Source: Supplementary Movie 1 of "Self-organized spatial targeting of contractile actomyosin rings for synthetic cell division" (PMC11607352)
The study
The authors enclose purified actin, fascin (a bundling protein), muscle myosin II and the bacterial proteins MinD and MinE in giant unilamellar lipid vesicles. There are no living cells. MinD and MinE use ATP to bind and leave the membrane and can form moving patterns. Biotinylated actin is linked to the inner membrane through neutravidin.

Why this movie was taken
It follows one vesicle containing both systems over time (2.4 µM actin, 0.6 µM fascin, 0.05 µM myosin II, 3 µM MinD, 3 µM MinE, 5 mM ATP, 50 g/L Ficoll70 as crowder). Four panels, left to right: green, EGFP-MinD; magenta, ATTO647-actin; merge of the two; brightfield. The panels carry no channel names; this reading follows the colours and methods. Fluorescence is confocal, probably shown as z-projections. Parts of neighbouring vesicles are also in view. Clock in hh:mm:ss, from 0 to about 15 min 33 s, 66 frames, roughly 14 s apart on average. Scale bar 10 µm.

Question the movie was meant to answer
How are MinD and the actomyosin bundles distributed in the vesicle over time, and does the arrangement of the bundles change?

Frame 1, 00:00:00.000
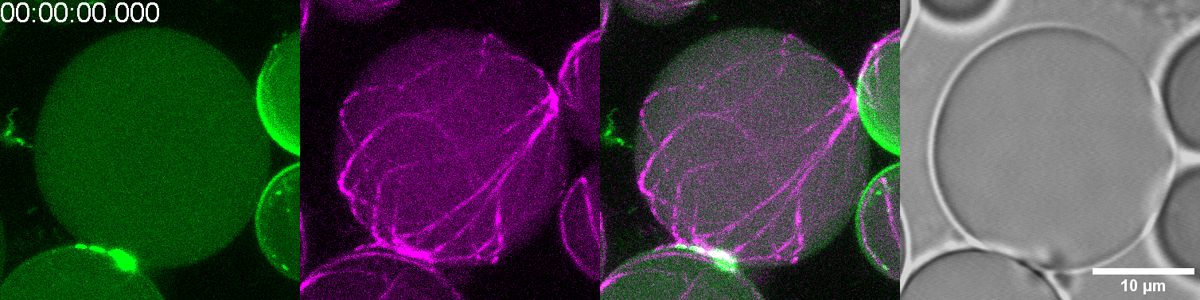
This is a cell-free model of a dividing cell's cortex: a lipid vesicle about 23 µm across holding two ATP-driven systems. Fascin cross-links actin filaments into stiff bundles, neutravidin tethers them to the inner membrane, and myosin II can slide and gather them. MinD binds the membrane when it carries ATP; MinE triggers hydrolysis and releases it, and in other reconstitutions this cycle produces waves, pole-to-pole oscillations or whole-vesicle pulses. The movie asks whether Min patterns and actomyosin influence each other's position, since a contractile ring must be placed as well as built.

At this moment, most MinD in the central vesicle appears to be in the lumen: EGFP-MinD fills it evenly, with no bright rim. Neighbouring vesicles carry MinD along their membranes, so they are in a different phase or a different state; one frame cannot say which. The actin is already bundled into long, curved cables that mostly follow the vesicle surface. Several converge on a dense node beside the right-hand neighbour and others gather near the lower contact, probably through myosin pulling and fascin cross-linking. They form an asymmetric web rather than a single ring, and the brightfield outline stays round, without a furrow. The bright MinD clump at the lower contact may be an aggregate, and its vesicle of origin is unclear.

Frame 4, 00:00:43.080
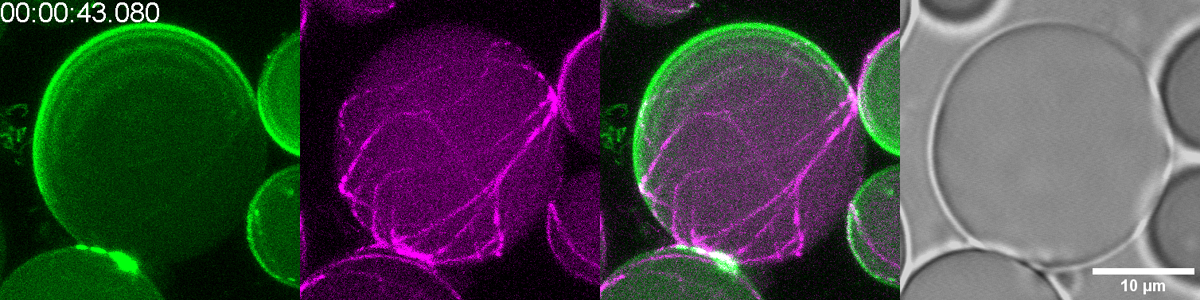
MinD in the central vesicle has switched from the lumen to the membrane, but only on one side. The lumen stays uniform until about 14 s, a faint rim appears by 29 s, and by 43 s a bright cap covers the upper-left membrane while the lumen dims. This faster-than-linear rise fits cooperative binding, in which membrane-bound MinD-ATP recruits more MinD before MinE catches up and releases it. Lumenal depletion argues for redistribution of an existing pool. The nested arcs inside the cap are probably optical sections of the curved membrane in the projection, rather than separate waves.

The vesicle was therefore in a detached phase at the start. One binding event cannot yet distinguish pole-to-pole oscillation from a travelling wave or pulse. The cap lies largely opposite the densest actin, but the cables and their nodes keep nearly the same arrangement, so the bundles have not visibly responded to MinD. The outline remains unfurrowed.

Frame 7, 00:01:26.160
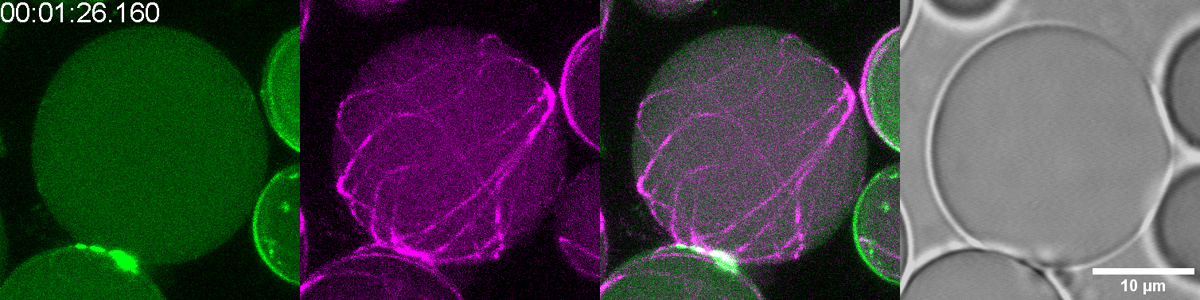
MinD has left the membrane again and returned to the lumen. Most of the cap is gone by 57 s, leaving a faint rim on the same side. By 72 s the lumen is evenly refilled, and it stays so at 86 s. This abrupt release fits MinE building up on the MinD-covered membrane and triggering ATP hydrolysis; MinE itself is not labelled. Released MinD-ADP must exchange its nucleotide before rebinding, which probably contributes to the pause.

No cap forms on the opposite side in the sampled frames, so this cycle looks more like a one-sided pulse than pole-to-pole oscillation, though a brief event between frames could be missed. The neighbours run on their own timing, as expected of sealed vesicles: the lower right-hand one keeps its MinD rim, while the upper right-hand one loses much of its membrane MinD and actin spreads along that rim instead. This is an early hint that MinD and tethered actin exclude each other.

In the central vesicle, the actin nodes and main cables hold their positions through attachment and release, with only slight shifts in thin strands near the top. One pulse has therefore not visibly rearranged its network.

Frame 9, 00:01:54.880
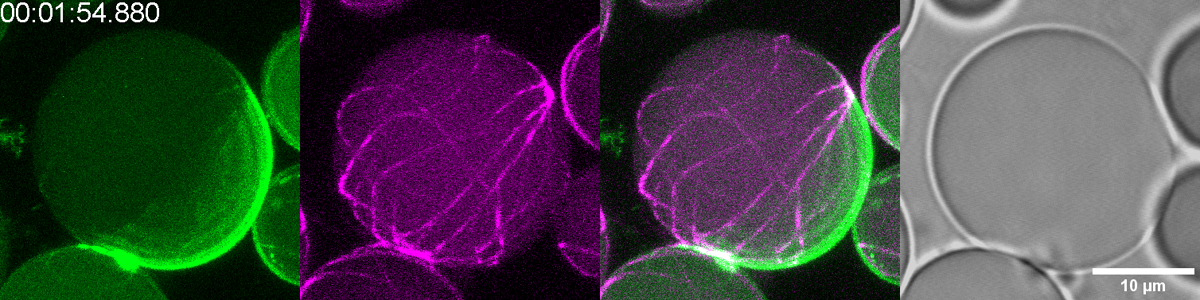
MinD has rebound the membrane, now on the side opposite its first cap. It remains in the lumen at 100 s, but by 115 s a bright cap covers the lower-right membrane while the lumen dims, again fitting cooperative recruitment from a shared pool. My earlier preference for a one-sided pulse now looks wrong: this supports pole-to-pole oscillation with a lumenal pause between poles. The caps at 43 and 115 s suggest a half-cycle near 70 s, though one alternation does not establish a period. MinE lingering at the old pole probably delays rebinding there, giving the opposite membrane the advantage.

The cap spans the region between the right-hand actin node and the lower cluster. Both anchor sites stay put, but the thick cable leaving the right node now appears as several fanned strands. That could be an early response to MinD, myosin-driven sliding or a slight vesicle tilt in projection; a repeat at the next cycle would help distinguish them. No furrow has formed.

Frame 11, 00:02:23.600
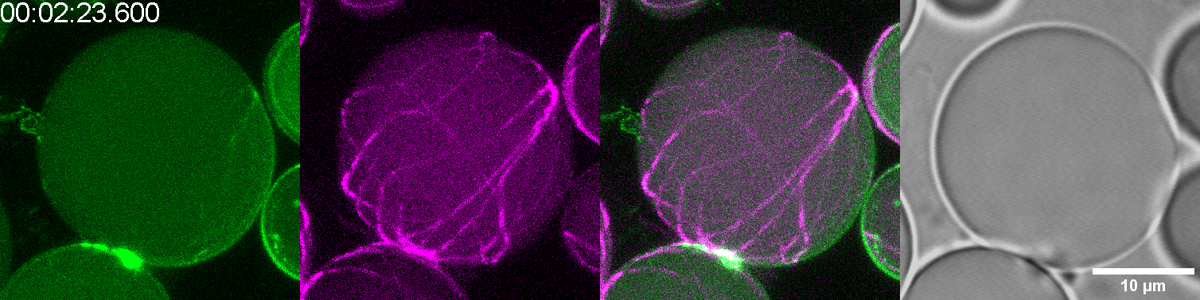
MinE has probably cleared MinD from the lower-right pole, returning the protein to the lumen and completing a second attachment-release cycle. The cap persists at 129 s, with its inner edge drawn slightly toward the rim, then collapses by 143 s as the lumen refills evenly, leaving a weak rim. Slow narrowing followed by abrupt loss fits MinE-stimulated hydrolysis overtaking recruitment. A few faint MinD streaks remain near the right actin node and the lower-right cable end; they may be MinD held there, or actin signal bleeding through.

The fanned actin strands have drawn together into a thick, closely paired cable between the right node and the lower cluster. They were already converging at 129 s, while MinD was still bound, so release alone did not trigger this. Fascin zippering and myosin sliding could bring them together, although tilt remains possible. The fanning was therefore transient, and with the anchors and round outline unchanged, lasting reorganization by MinD is still unproven.

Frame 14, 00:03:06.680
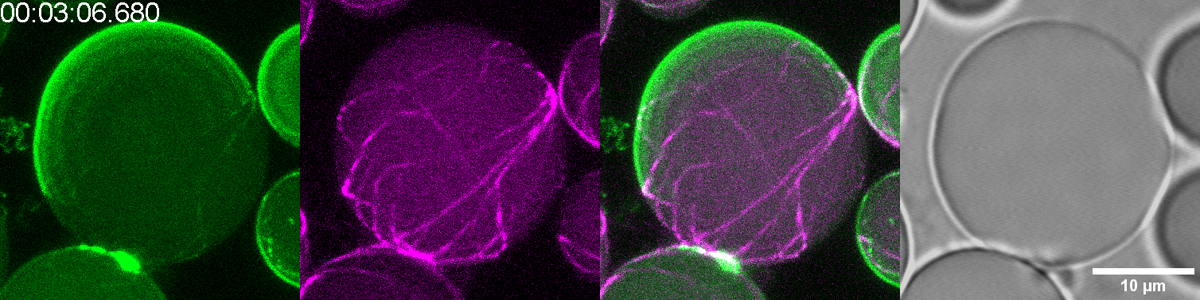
MinD has returned to its first pole, completing one full oscillation. It stays in the lumen through 172 s, then by 187 s a bright cap covers the upper-left membrane and the lumen dims. Caps at 43, 115 and 187 s on alternating sides strengthen the case for pole-to-pole oscillation, with a half-cycle near 72 s and a full period near 144 s. The long pause followed by onset within one 14 s interval fits slow recovery of MinD-ATP, then cooperative recruitment where MinE is probably scarcest.

The cap runs roughly from the left actin node to the right one, leaving the thickest cables mostly outside it. Those cables merge into one tight bundle by 158–172 s, then splay slightly as the cap appears. They also fanned at 115 s with the opposite cap, so splaying may accompany MinD attachment at either pole, though a small vesicle shift could mimic it. The anchors persist and no furrow forms. Faint MinD-channel streaks lie along the cable through both phases, yet the equally bright cables carried none in the lumenal frames of the first 86 s. A constant bleed-through therefore fits poorly; MinD slowly sticking to bundles, or a change in the actin dye, fits better.

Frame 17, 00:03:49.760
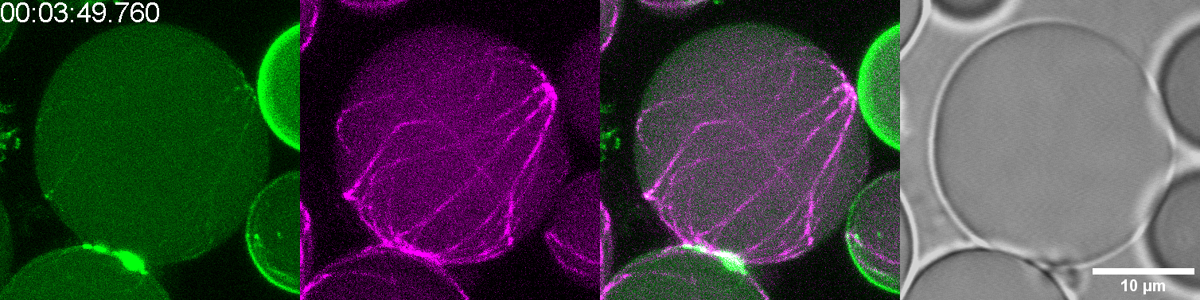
MinD has again left its first pole, probably through MinE-stimulated hydrolysis, and returned to the lumen. The cap holds through 201 s, then collapses by 215 s; the lumen is evenly refilled at 215 and 230 s. As with the opposite cap, attachment lasts across at least two frames and then ends abruptly. If the rhythm holds, the lower-right membrane should bind MinD near 259 s.

The upper right-hand neighbour brightens strongly meanwhile, on its own cycle, and as MinD covers its rim the actin lining that rim almost disappears. Actin had spread there when membrane MinD fell at 57–72 s, so the two now look mutually exclusive, though part of this vesicle is out of view.

In the central vesicle the thick cable separates into a broad fan from the right node, with one strong strand now running fairly directly to the lower-right anchor. Splaying begins under the cap but widens and persists after release, so my suggestion that it accompanies attachment now looks too simple. Myosin sliding or tension could redistribute strands between fixed anchors, and tilt could contribute. The main anchors and round outline persist. The MinD-channel streaks along actin are slightly stronger than before, again unlike constant bleed-through.

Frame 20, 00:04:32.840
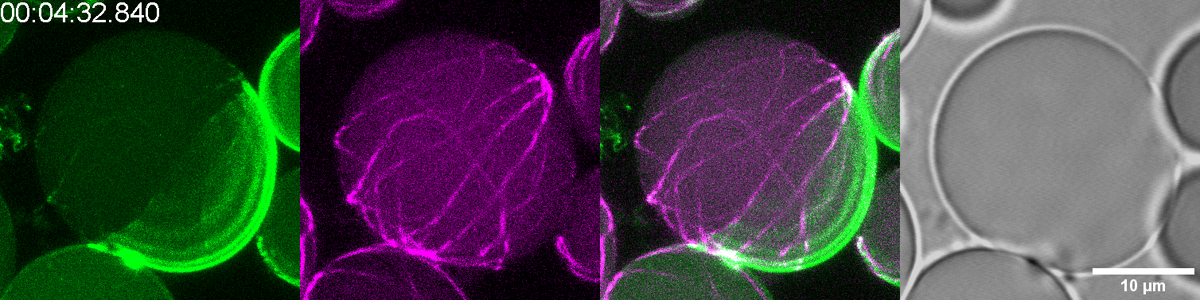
MinD has rebound the lower-right pole, close to the 259 s predicted from the earlier rhythm. It is still in the lumen at 244 s, forms a weak cap at 258 s and a strong one by 273 s, while the rest of the vesicle dims. This supports sustained pole-to-pole oscillation. The intermediate stage fits a patch that amplifies as bound MinD-ATP recruits more from the lumen. The right-hand neighbours dim or lose part of their membrane MinD meanwhile, again out of step.

The cap's inner border runs from the right actin node to the lower cluster, roughly parallel to several cables. The cables stay largely in place through 258 s, then spread into more separate, nearly parallel strands as the cap becomes strong. The lower-right anchor shifts slightly, and a strand near the left rim straightens. MinD could be displacing tethered bundles, but the vesicle also shifts slightly at 273 s, so movement or tilt could contribute. No furrow has formed.

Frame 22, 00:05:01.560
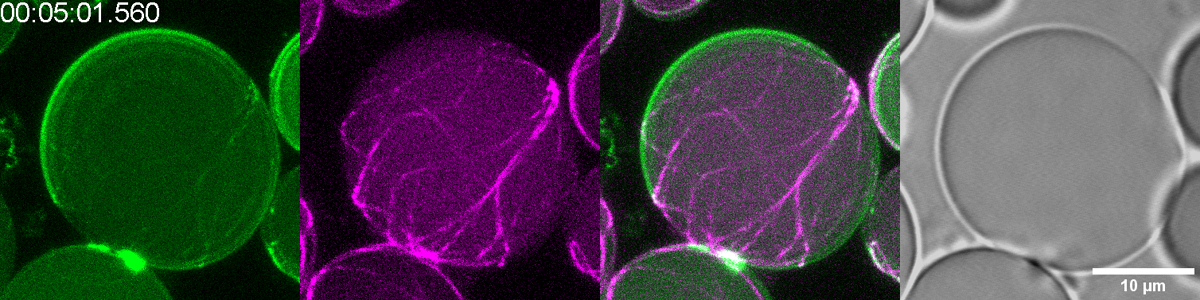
MinD is handing over from the lower-right pole to the upper-left pole, this time with no fully lumenal phase in the sampled frames. The lower-right cap dims and its inner edge retracts toward the rim at 287 s. By 301 s it has collapsed to a weak rim, the lumen has refilled, and a brighter rim already lines the upper-left membrane. The alternation holds, but the 72 s half-cycle does not: extrapolation placed the next upper-left cap near 331 s. Faster nucleotide exchange or less MinE remaining at that pole could shorten the pause; one early onset cannot say which.

The fanned strands merge into paired cables by 287 s, while MinD is still bound, then into one thick bundle that forks to the lower cluster and lower-right anchor. This repeats the 115–143 s sequence, strengthening a link between a strong lower-right cap and spread bundles, perhaps through MinD crowding tethered actin aside. Fascin and myosin could then regather them. The cap-free fan at 230 s and slight vesicle movement still argue for caution. No furrow has formed.

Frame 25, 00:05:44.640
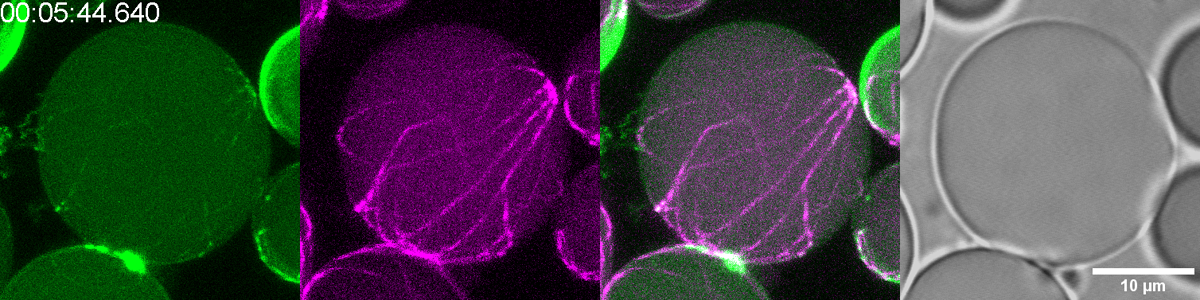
MinE has probably ended another upper-left attachment phase. The rim seen at 301 s amplifies into a broad cap by 316 s as the lumen dims, collapses to a faint rim by 330 s, and leaves MinD evenly lumenal at 345 s. MinD first appeared at this pole at 187 and 301 s and collapsed at 215 and 330 s, so the full upper-left cycle has shortened from about 144 to about 115 s, by as much as the early handover suggested, and the two half-cycles have become unequal. Both upper neighbours brighten as this vesicle empties its membrane, again out of step.

The cap spans the membrane between the left and right actin nodes, and both nodes sit slightly farther from that pole at 316 s, then partly return. MinD could be pushing tethered actin, though vesicle movement could contribute. The thick bundle stays together through 330 s, then opens into a fan at 345 s, as it did at 230 s. This repeat shows that spreading is not specific to a lower-right cap, weakening direct crowding as its sole cause; myosin-driven sliding, delayed relaxation or tilt remain possible. No furrow has formed.

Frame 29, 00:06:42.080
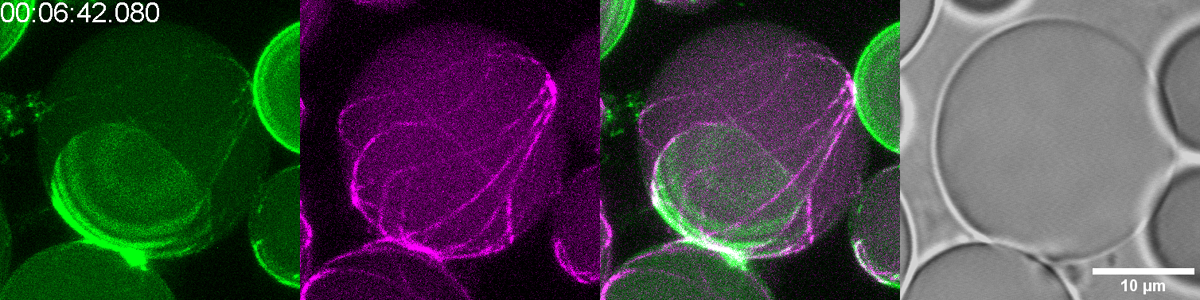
MinD has rebound the lower pole after a long lumenal pause, but its cap now sits at the lower left. It stays lumenal through 388 s, then covers the membrane between the left actin node and the lower cluster by 402 s as the lumen outside the cap dims. This is 144 s after MinD first appeared at the lower pole at 258 s, and that earlier cap also followed its predecessor by about 144 s. The lower pole therefore keeps time although the upper one came early and the axis has turned; uneven residual MinE could favour the new site.

The actin fan stays nearly still through the MinD-free frames, then rearranges as the cap forms: the kinked left cable rounds into an arc along the cap's edge, the left node smears along the rim, and the fan gathers beside the opposite edge. With the outline steady, this is the strongest sign yet in the central vesicle that membrane-bound MinD pushes tethered bundles aside, though a few strands remain inside the cap. On flat membranes, MinDE waves likewise displace lipid-anchored streptavidin into MinD-poor zones (PMC6158289). My earlier emphasis on myosin sliding or tilt looks weaker; the cap-free fan may be the relaxed state. No furrow has formed.

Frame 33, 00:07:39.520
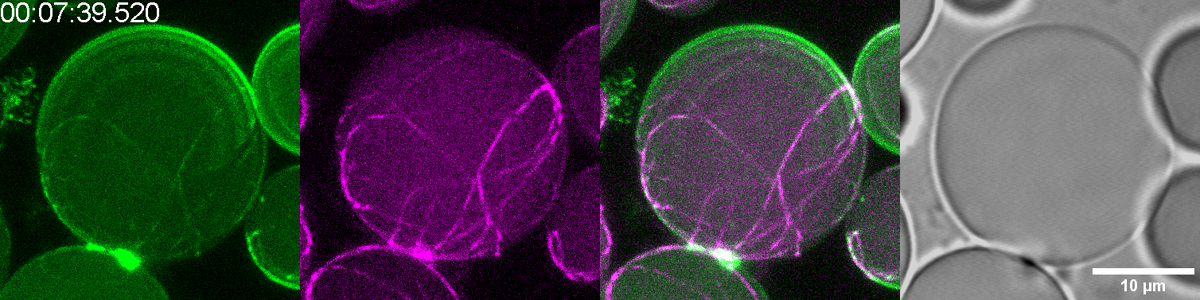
MinD is handing over from the lower-left pole to the upper right, so both poles have now turned the same way round the vesicle. In projection the lower pole has moved roughly 80–100° and the upper only about 40°, so the axis has probably also tilted in depth rather than simply rotated. The lower cap creeps up the left rim while its lower-right end retracts by 431 s, fades as the lumen refills at 445 s, and by 459 s a new MinD rim lines the top down to the right actin node. This handover is quick, with little or no fully lumenal phase, whereas the preceding pause was long.

The actin fan gathers by 431 s into a thick, kinked bundle touching the cap's corner, and a thin strand joins the left arc to that kink along the cap's straight edge. MinD probably swept bundles to its border, though the bundles could also fence MinD in. The arc and kinked bundle outlast the cap, so a fan is not the immediate relaxed state; tethers and fascin may hold the new arrangement. As MinD arrives, the right node elongates along the rim, as the left node did earlier. No furrow has formed.

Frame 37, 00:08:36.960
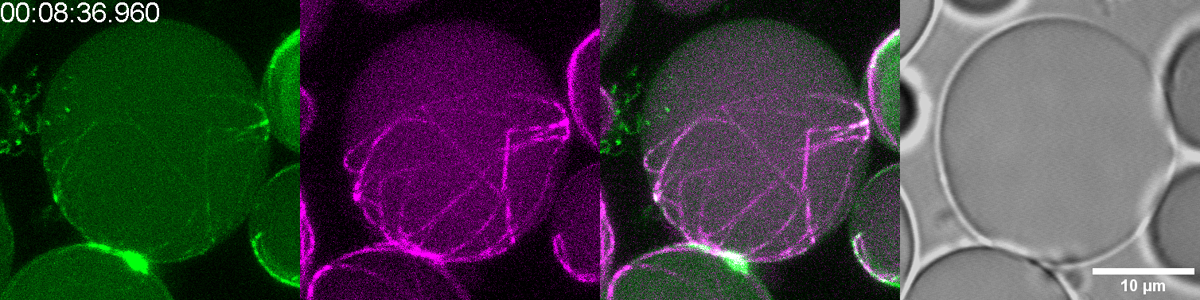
Membrane-bound MinD has probably helped push the actin network away from the upper pole, and the network stays displaced after MinD leaves. The upper cap holds through 474 s, collapses to a weak rim by 488 s, and MinD is evenly lumenal at 502 and 517 s, consistent with MinE-stimulated release. The right node slides a few micrometres down the rim while the lower anchors and outline stay nearly fixed, so whole-vesicle rotation explains this poorly. The largest step falls between 474 and 488 s, so cap persistence and release cannot be separated.

The thick cable folds into a sharp corner, possibly a cross-linked joint or a fascin bundle buckling under load. By 517 s, with MinD still lumenal, the long diagonal cable from the right node is no longer distinct, and arcs crowd the lower half. Myosin sliding or elastic relaxation is therefore probably acting too; the earlier pushing model is incomplete. Streaks along actin in the MinD channel have grown from undetectable in the opening frames to clear, while the actin signal has not risen, so fixed bleed-through is unlikely; retained MinD or a dye change remains possible. No furrow has formed.

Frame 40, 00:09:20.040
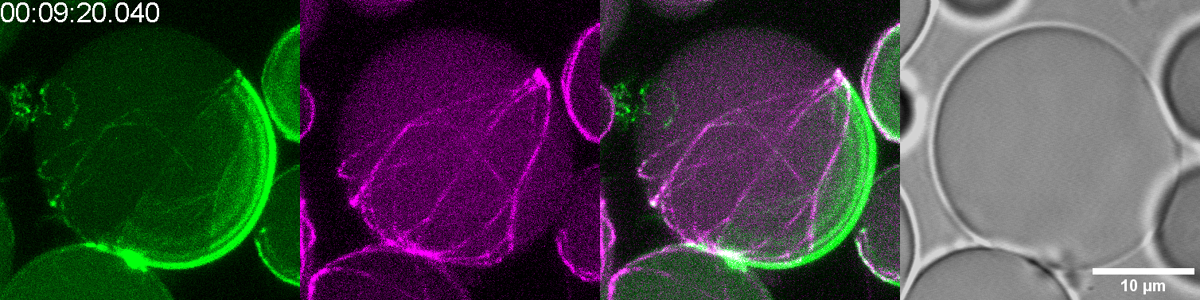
MinD has rebound the lower-right membrane and is probably pushing the actin network back toward the upper pole. MinD is still lumenal at 531 s. A faint cap forms by 546 s and becomes strong by 560 s as the lumen dims, filling the membrane from the right actin node to the lower contact. The axis has therefore turned back, yet lower-pole binding begins about 144 s after it began at 402 s, the same interval as before. The timing of this pole is thus steadier than its position.

The right node climbs about 5 µm along the rim, with its largest step as the cap strengthens, and compacts at the cap's upper end. The earlier downward displacement was thus reversible, and reversal with cap position favours MinD pushing tethered bundles. However, the folded cable loosens at 531 s, before the cap, so elastic relaxation or myosin probably contributes. The cable then curves along the cap's inner border. Slight vesicle movement cannot easily explain the node's travel relative to the lower anchors. No furrow has formed.

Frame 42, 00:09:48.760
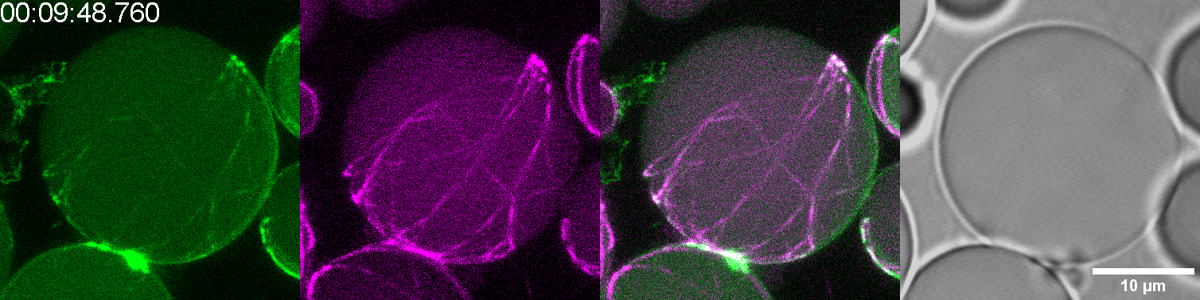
MinE has probably cleared the lower-right pole, sending MinD back to the lumen. The cap is still strong at 574 s, but it has already thinned beside the lower contact and retreated to a sharper inner edge; by 588 s it has collapsed to a weak rim and the lumen has refilled. Loss therefore starts at the lower flank before the abrupt release.

At 574 s the lower part of the actin cable lies along the cap's inner edge, as expected if MinD and tethered bundles exclude each other, though either could be setting that border. The right node climbs roughly another 1–2 µm, mostly during the interval in which the cap collapses, so pushing by a standing cap cannot be shown to drive this last step; myosin or elastic tension may contribute. The node loosens into several clumps, and long, nearly straight strands again join it to the lower cluster, so the diagonal connection lost by 517 s has largely returned. The other anchors hold, and no furrow forms.

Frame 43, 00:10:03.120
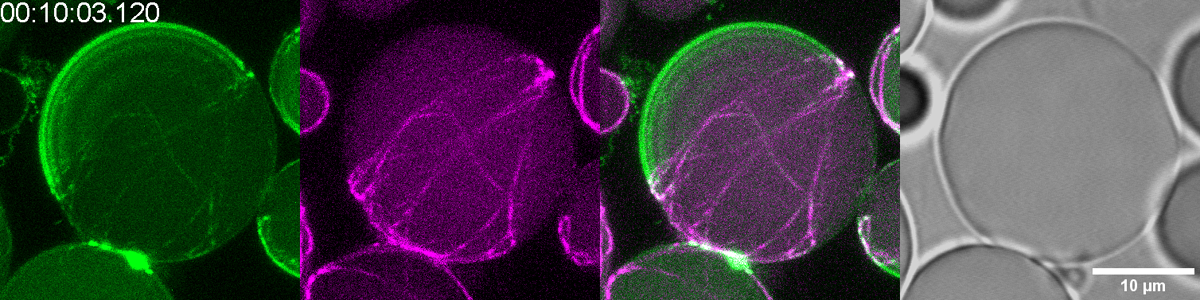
MinD has jumped to the upper-left membrane within one sampling interval, with no fully lumenal phase captured. A cap now stretches from the left actin node to the right one and the lumen dims, while the lower-right rim disappears. This pole was last capped at 459–474 s, so it returns after roughly 130–145 s. As at 301 and 459 s, the lower-to-upper handover is quick, and the longer pauses fall on the way back; MinE may linger longer at the lower pole, but it is unlabelled.

The right node reverses its climb, sliding about 2 µm down the rim, while the left cable end moves down the opposite rim and compacts. In-plane vesicle rotation would carry both the same way around, and the lower anchors hardly move, so this favours MinD pushing tethered bundles away from its pole. The node-to-cluster strands rearrange into shallower cables and a clear kinked one. Tilt or myosin may contribute. No furrow has formed.

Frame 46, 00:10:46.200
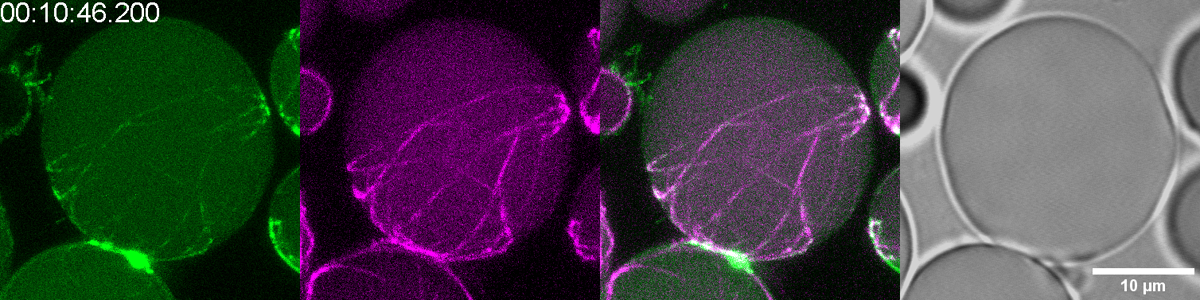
MinE has probably ended another upper-left MinD attachment phase, leaving an actin network that stays displaced. The cap is still broad at 617 s, collapses to a faint rim by 632 s, and MinD is evenly lumenal at 646 s, beginning the long pause usual before the lower pole rebinds.

While the cap stands, the right actin node slides about 3 µm further down the rim and the peaked cable flattens into a long strand spanning the two nodes along the cap's inner edge. The node moves less than 1 µm during the release interval and then stops. Its travel is thus largely tied to membrane-bound MinD, which the 474–488 s step could not show, and favours MinD pushing tethered bundles aside.

The strands keep this arrangement without MinD, probably held by fascin and membrane tethers. At the left node, the end splits and its upper tip drifts back about 1 µm, perhaps elastic recoil. No furrow has formed.

